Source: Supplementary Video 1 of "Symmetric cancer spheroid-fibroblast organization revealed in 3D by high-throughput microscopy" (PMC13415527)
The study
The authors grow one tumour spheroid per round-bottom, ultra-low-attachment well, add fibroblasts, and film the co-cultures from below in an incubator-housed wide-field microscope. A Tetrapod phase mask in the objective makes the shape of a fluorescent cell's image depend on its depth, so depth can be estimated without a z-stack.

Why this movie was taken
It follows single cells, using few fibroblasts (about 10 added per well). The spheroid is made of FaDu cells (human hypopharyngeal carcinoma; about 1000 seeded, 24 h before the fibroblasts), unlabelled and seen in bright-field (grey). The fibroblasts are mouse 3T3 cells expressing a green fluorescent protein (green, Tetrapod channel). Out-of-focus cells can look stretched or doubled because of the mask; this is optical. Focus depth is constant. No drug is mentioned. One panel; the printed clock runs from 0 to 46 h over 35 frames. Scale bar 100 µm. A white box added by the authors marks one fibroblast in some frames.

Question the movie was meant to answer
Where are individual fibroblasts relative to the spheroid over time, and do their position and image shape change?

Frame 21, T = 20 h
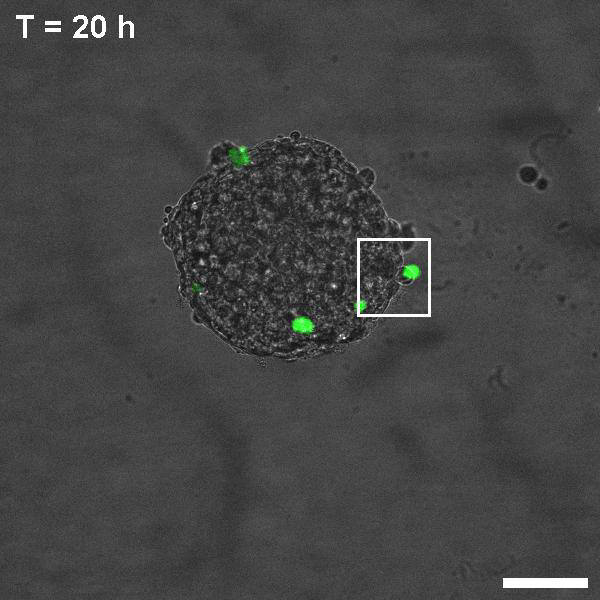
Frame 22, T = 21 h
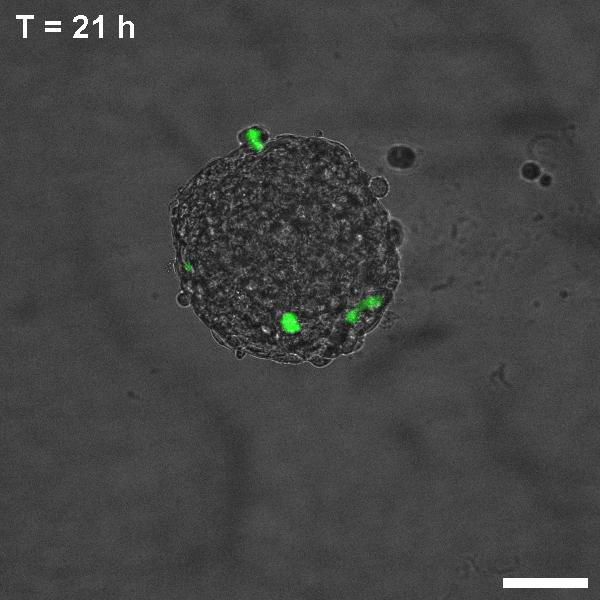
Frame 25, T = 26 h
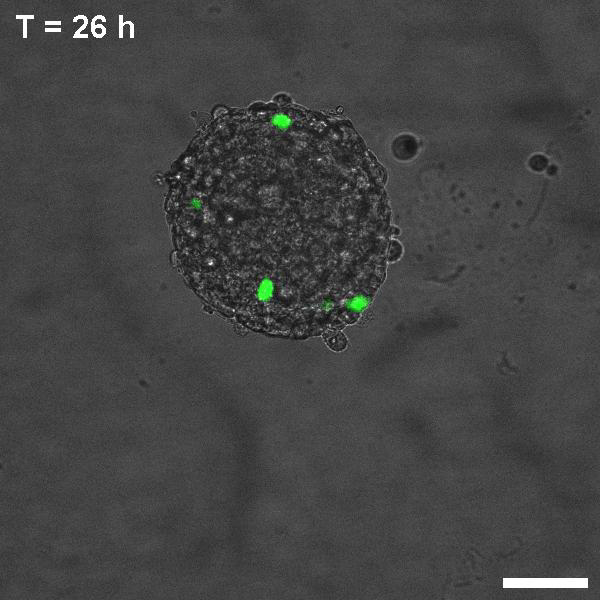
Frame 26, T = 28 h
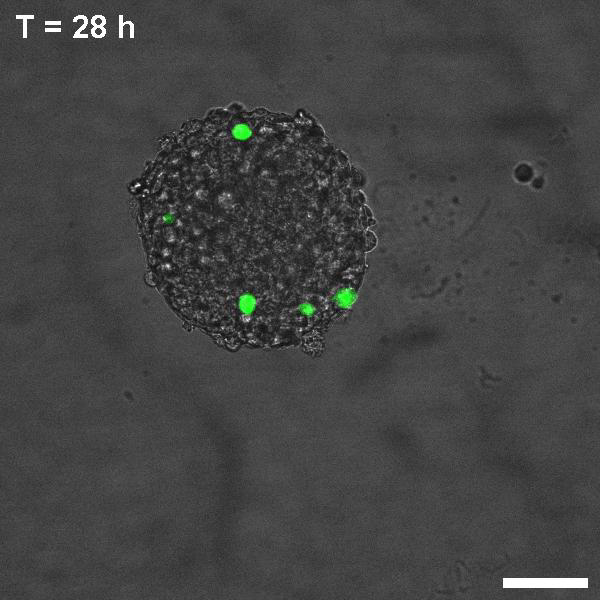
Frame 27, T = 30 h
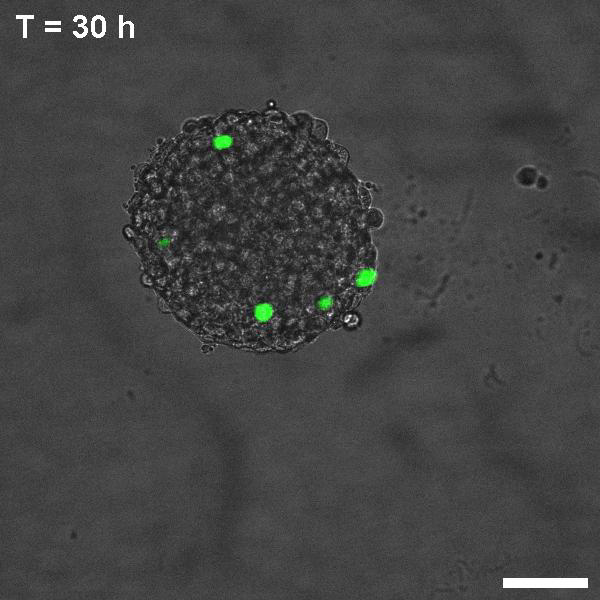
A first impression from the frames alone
Boxed fibroblast makes one abrupt step toward its neighbour, through a bridged intermediate, then keeps its new place. Seen: measured around the tumour centre, the boxed fibroblast is about 60-68 degrees from the bright oval fibroblast from 12 to 20 h. At 21 h it is about 55 degrees away, and by rough measurement it stays near 54-59 degrees to about 44 h, through later turns and reversals. At 21-24 h a bridged, elongated signal replaces the compact cell outside the rim. By 26 h there is again a compact cell at the rim with a separate dim neighbour, at about half the 20 h gap. Inference: a single relocation followed by stable anchorage fits less well with continuous crawling or tilt. A loosely perched fibroblast may have spread, touched its neighbour or the tumour surface, pulled itself in and anchored. Caution: at 22-24 h the lobes lie only a little off the early mask-splitting direction, so defocus may contribute to the bridge, although their separation looks larger than in the early split images.

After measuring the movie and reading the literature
A perched fibroblast slips inward beside its neighbour
Within one hour, one of five tracked fibroblast signals on a tumour ball shifted about 35 micrometres relative to the others, appeared stretched beside a second fibroblast for a few hours, then was round again with most of the old spacing between the two restored.

What cannot be tested comes first. Whether the cell crawled, touched its neighbour, pulled or anchored is beyond hourly, saturated images of one well. The claim that it kept a new spacing to its neighbour came out against.

A fibroblast rides at or beyond the rim of a FaDu spheroid, rounded, from about 15 to 20 h. One hour later the compact cell is gone from that perch, and an elongated green signal lies just inside the rim, reaching the place of a smaller fibroblast.

The step is seen in 1 of 5 tracked bodies and 1 of 17 intervals. When the tumour is treated as a rigid turning ball, the boxed cell is missed by 29 px, about 34 µm, between 20 and 21 h. It is missed by 3-12 px in its other 16 intervals, and the other four bodies never exceed 17 px in 68 tests (scale). The centre-free distance to the bright oval fibroblast drops from 120 to 82 px, and the radius from 1.07 to 0.84 tumour radii. A step describes the boxed-oval bearing better than a slope. Against this, bright-field texture matches worst in that hour, so a local jolt or slump is possible. The bearing to the left dim cell shows no clean step.

The bridge is less secure. Two lobes appear in 3 of 3 frames, 24-28 px apart. Only the 21 h axis (35°) leaves the 6-21° range of early mask splits; the 22 and 24 h axes lie in it. The left lobe keeps the neighbour's place in all three, so two bodies is the best reading.

Then the pair parts. The gap is 48 px at 12-17 h, 60 px during the perch, 27 px at 21-26 h and 47 px at 28-44 h. About 8° of the change against the oval persists, of which about 5° is the oval and neighbour converging. Similar elongation at 32, 34 and 42 h brings no comparable step.

I infer that one perched cell slipped inward, lay stretched beside a neighbour, and re-compacted.

The source paper describes climbing, penetration and joining of the nearest cluster. Its box ends at 20 h; Fig. 3 shows images to 15 h, and Fig. S4 is a calibration. Video 2 has no testable single cell. Outside the source, fibroblasts spread over tumour aggregates under confinement. What is left as new is one event, of a known kind.

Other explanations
1. Passive slump of the perched cell, or of the FaDu bleb carrying it, in a local jolt: about 25%. For: it sat on a bulge, and the bright-field match is weakest in that hour. Against: the other four bodies, fitted alone, make one near-rigid turn within 2-8 px. It gives the same path with a different cause.
2. Whole-spheroid tilt or rotation alone: under 5%. A rigid fit with free hemisphere choice leaves 29 px for the boxed cell, the largest of 85 body-intervals.
3. One defocused cell split by the Tetrapod mask as the whole signal: about 5%; as a contributor to the bridge look: about 50%. For: bearings in 2 of 3 frames on the mask axis, dimmer peak. Against: 35° at 21 h, and the left lobe in the neighbour's place in 3 of 3 frames.
4. Identity swap, loss of the boxed cell, or division: about 5%. Body count and summed signal argue against, weakened by saturation.
5. Contact, pulling toward the neighbour and stable anchorage (first reader's mechanism): about 7%, a stronger version of the active reading. The gap reopens from 27 to 47 px.
6. Segmentation or centre error: under 2%. The centre-free distance also falls by 38 px.

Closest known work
NEAREST: PMC13415527 (source, opened): same well; reports climbing, penetration and fibroblasts joining the nearest cluster. Left as new: one inward slip of a single fibroblast after 20 h, with a temporary close approach and re-separation, n = 1.
- PMC10869726 (passages opened): fibroblasts, including NIH3T3, with cancer aggregates. Spreading over the aggregate requires confinement, begins as chains, and is delayed by N-cadherin depletion. Same: fibroblasts spreading on a tumour aggregate. Differs: encapsulated and collective.
- PMC10805323 (passages opened): time-lapse of fibroblasts migrating to and contacting mammary organoids; contractility not needed for migration or contact. Differs: branching outcome, organoids in culture with matrix-like setting.
- PMC7787963 (passages opened): immortalised mouse fibroblasts move, aggregate and compact in low-attachment wells; PKN2 and N-cadherin involved. Differs: no tumour spheroid.
- PMC6342997 (passages opened): cancer cells migrate on fibroblast protrusions in collagen. Different moving cell.
- PMC12606758 (passages opened): fibroblasts with breast cancer cells in 2D and spheroids; no single-cell surface step in the passages read.
- PMC8074759 and PMC13684131 (search abstracts only): protrusion-mediated clustering of A549 cells; stromal arrangement in tumour spheroids.

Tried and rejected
- First automatic centre fit drifted once debris and the white box touched the rim; replaced by box-masked robust circle fits.
- Whole-spheroid tilt: 3D rigid fits with hemisphere choice, then the same test on all five bodies over 17 intervals; rejected for the boxed cell at 20-21 h only. 12-15 h and after 42 h not tested, as the left dim cell was not used there.
- Bright-field polar correlation as a co-rotating frame: useful for most hourly steps but weakest at 20-21 h and poor after 22 h; support only. A true FaDu co-rotating track could not be made.
- Integrated GFP as an identity or division test: limited by saturation and the box edge.
- 'Keeps its new place': holds modestly against the oval, fails against the neighbour. Bearing to the left dim cell shows no clean step (145 before, 137-144 at 21-26 h, 147-148 at 28-30 h).
- Elongation as unique to the event: the boxed signal is also drawn out at 32, 34 and 42 h.
- Movie 2 outlines change size when boxes appear (frames 25-31), so its radii were not used.

